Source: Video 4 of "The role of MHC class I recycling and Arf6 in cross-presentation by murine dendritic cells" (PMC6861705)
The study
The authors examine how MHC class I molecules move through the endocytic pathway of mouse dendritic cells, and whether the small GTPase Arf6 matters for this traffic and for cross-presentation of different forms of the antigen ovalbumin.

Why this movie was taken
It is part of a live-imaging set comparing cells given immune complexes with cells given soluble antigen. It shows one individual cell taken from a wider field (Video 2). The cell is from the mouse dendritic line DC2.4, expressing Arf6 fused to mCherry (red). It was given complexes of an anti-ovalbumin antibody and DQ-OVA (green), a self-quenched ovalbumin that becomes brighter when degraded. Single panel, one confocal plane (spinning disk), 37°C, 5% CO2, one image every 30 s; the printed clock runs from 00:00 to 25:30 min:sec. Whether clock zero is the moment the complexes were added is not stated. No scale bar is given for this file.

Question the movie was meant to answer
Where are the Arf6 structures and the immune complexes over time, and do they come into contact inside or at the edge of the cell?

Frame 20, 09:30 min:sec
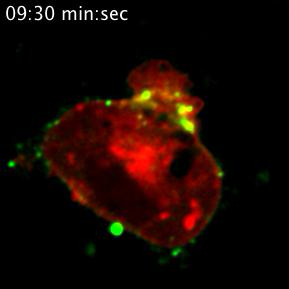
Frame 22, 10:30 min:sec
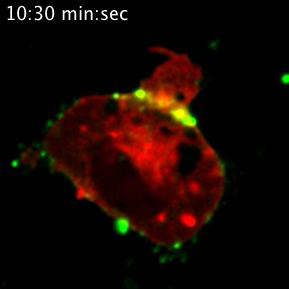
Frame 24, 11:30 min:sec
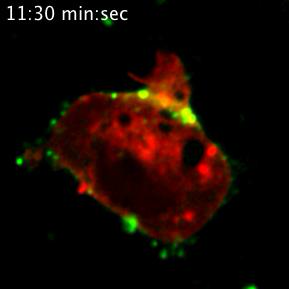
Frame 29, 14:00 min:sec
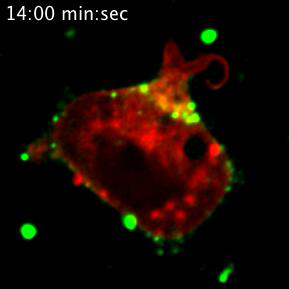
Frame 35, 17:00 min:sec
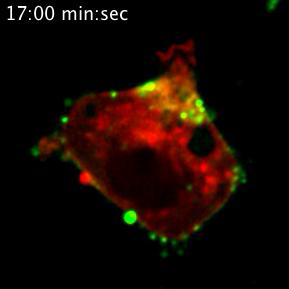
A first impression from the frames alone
Newly extended Arf6-bearing ruffle membrane stays almost free of complexes while they are held at its neck. Seen: from 09:30 the lobe, its spikes, the hooked extension at 14:00 and the loop at 16:00 carry Arf6 but almost no complexes, although dense clusters sit at the base and free complexes pass through the medium. The boundary at the neck lasts about 10 min while the ruffle repeatedly reshapes. Inference: retrograde actin flow may sweep bound complexes back, a barrier may exclude clustered receptors, or the new membrane may come from a receptor-poor internal store. The notes record complexes staying at the neck but do not treat the exclusion as a property of the new membrane.

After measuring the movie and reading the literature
Fresh ruffle starts bare beyond gathered immune complexes
In one dendritic cell, antibody-antigen clumps on a shrinking lobe end up at its base and fresh membrane pushes out beyond them; that membrane stays nearly bare for about nine minutes, and short exposure could explain much of this, though active clearing is not excluded.

The observation is real, in one ruffle of one cell. At 09:30 this dendritic cell pushes out a fresh lamella that spikes, curls and loops for about nine minutes. Its edge carries 0.4 to 0.7 detectable complexes per 100 pixels, against about 8 on the scored body outline. The same detector finds 2 to 3 on the same lobe a few minutes earlier, and free complexes are about as common as before. Green falls to the compression floor along the ruffle while red stays bright.

What could not be tested comes first: receptors and actin were not labelled, so cause is inference.

The minutes before explain part of it. The starting lobe collects complexes along its sides. From about 06:30 it shrinks and they crowd toward its base, the foremost ending about 3 micrometres back by 09:30. Between 09:00 and 09:30 the tip advances while the foremost complexes lie farther back. The bare ruffle is therefore membrane extended after the complexes had gathered. Pull by actin and passive gathering by the collapsing lobe cannot be told apart.

Is the new membrane special? It may simply be too short-lived. Successive outlines overlap by a median of about 0.43, and 69% of the edge has stood in place for a minute or less. At the earlier lobe's accumulation rate, 6 to 15 sightings are expected; 14 were seen, and density climbs with edge age from 0.26 to 1.41 per 100 pixels. Several measurements go the other way. At the early body rate 11 to 31 are expected. The climb with age disappears farther from the neck, where the oldest edge has none. Bright complexes are scarcer than expected. Body density hardly grew after 09:30, so the borrowed rate is itself uncertain. Short exposure is thus sufficient on one estimate, not proven; clearing by flow remains possible. The neck is no fixed barrier, since the collar fills with green.

Elsewhere in the same field, 7 of 8 hand-picked ruffle scores, at about four places, are bare and one is rich in complexes. A second cell shows a cluster at the root of bare, spiky membrane. There is no independent repeat, and slow binding makes empty ruffles weak evidence.

The paper plots this cell in Fig. 9I but skips the ruffle stage, and the passages read do not discuss it. The nearest result is in macrophages: IgG-bound Fc receptor clusters leave the pseudopod edge at full extension and travel rearward. This is plausibly a new setting of that behaviour. Labelling receptors and actin at a faster frame rate would decide between flow and short exposure.

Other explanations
Continuous retrograde flow clearing bound complexes through frames 20-40: 25% as the main cause. For: tip and complexes move oppositely at frames 19-20; the distal deficits; FcgR-IgG clusters flow rearward in macrophages. Against: few spots are seen on the ruffle at all, and the collar fills outward. Needed test: tracking at higher frame rate with actin label; cannot be run here.
Diffusion barrier or receptor exclusion at the neck: 8%. For: foremost complexes stay within about 15 px for 10 min; distal deficits. Against: faint green fills the collar; 1 of 8 ruffle scores is rich in complexes. Needed test: receptor label and photobleaching; cannot be run.
Receptor-poor membrane from an internal store: 5%. For: sudden eruption. Nothing measured bears on it.
Imaging artefact: 2%. Against: the ruffle is sharp in red and the same detector finds spots at its base in the same frames.

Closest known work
Nearest, opened: PMC4789268. In macrophages on mobile IgG bilayers, FcgR-IgG microclusters form at advancing pseudopod edges, detach at maximal extension and move rearward to accumulate centrally. Same: Fc-bound clusters leave a protrusion's edge and gather behind. Differs: macrophage, planar ligand on glass, labelled IgG in TIRF. Left as new: suspended complexes on a dendritic line, an Arf6 marker, and a second lamella emerging bare, in one cell.
PMC11507850 (opened): review; Arf6 in ruffle formation, circular ruffles as barriers to signalling intermediates. Differs: not immune complexes.
PMC8318000 (abstract only): actin retrograde flow moves B-cell receptor microclusters centripetally. Same principle, different receptor.
PMC10238861 (abstract only): finds no link between cluster size and cortical-flow coupling in the worm zygote; a caution against assuming flow selects clusters.

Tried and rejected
The first lobe mask and the field-wide thin-membrane score caught cell interiors and dim bodies. A check gave thin 0.41-1.26 vs body 0.49-0.99 per 100 px: no consistent exclusion across the field. It went against a general rule, but its mask is too poor to decide either way. The first tip trace followed the printed clock; redone in a check. The threshold-45 P values in a check used the lower threshold's rate and overstate the deficit. Bare ruffles of other cells are weak evidence, since binding there is slow and regions were chosen by eye. Searches for ruffle or Fc receptor exclusion found no direct match.

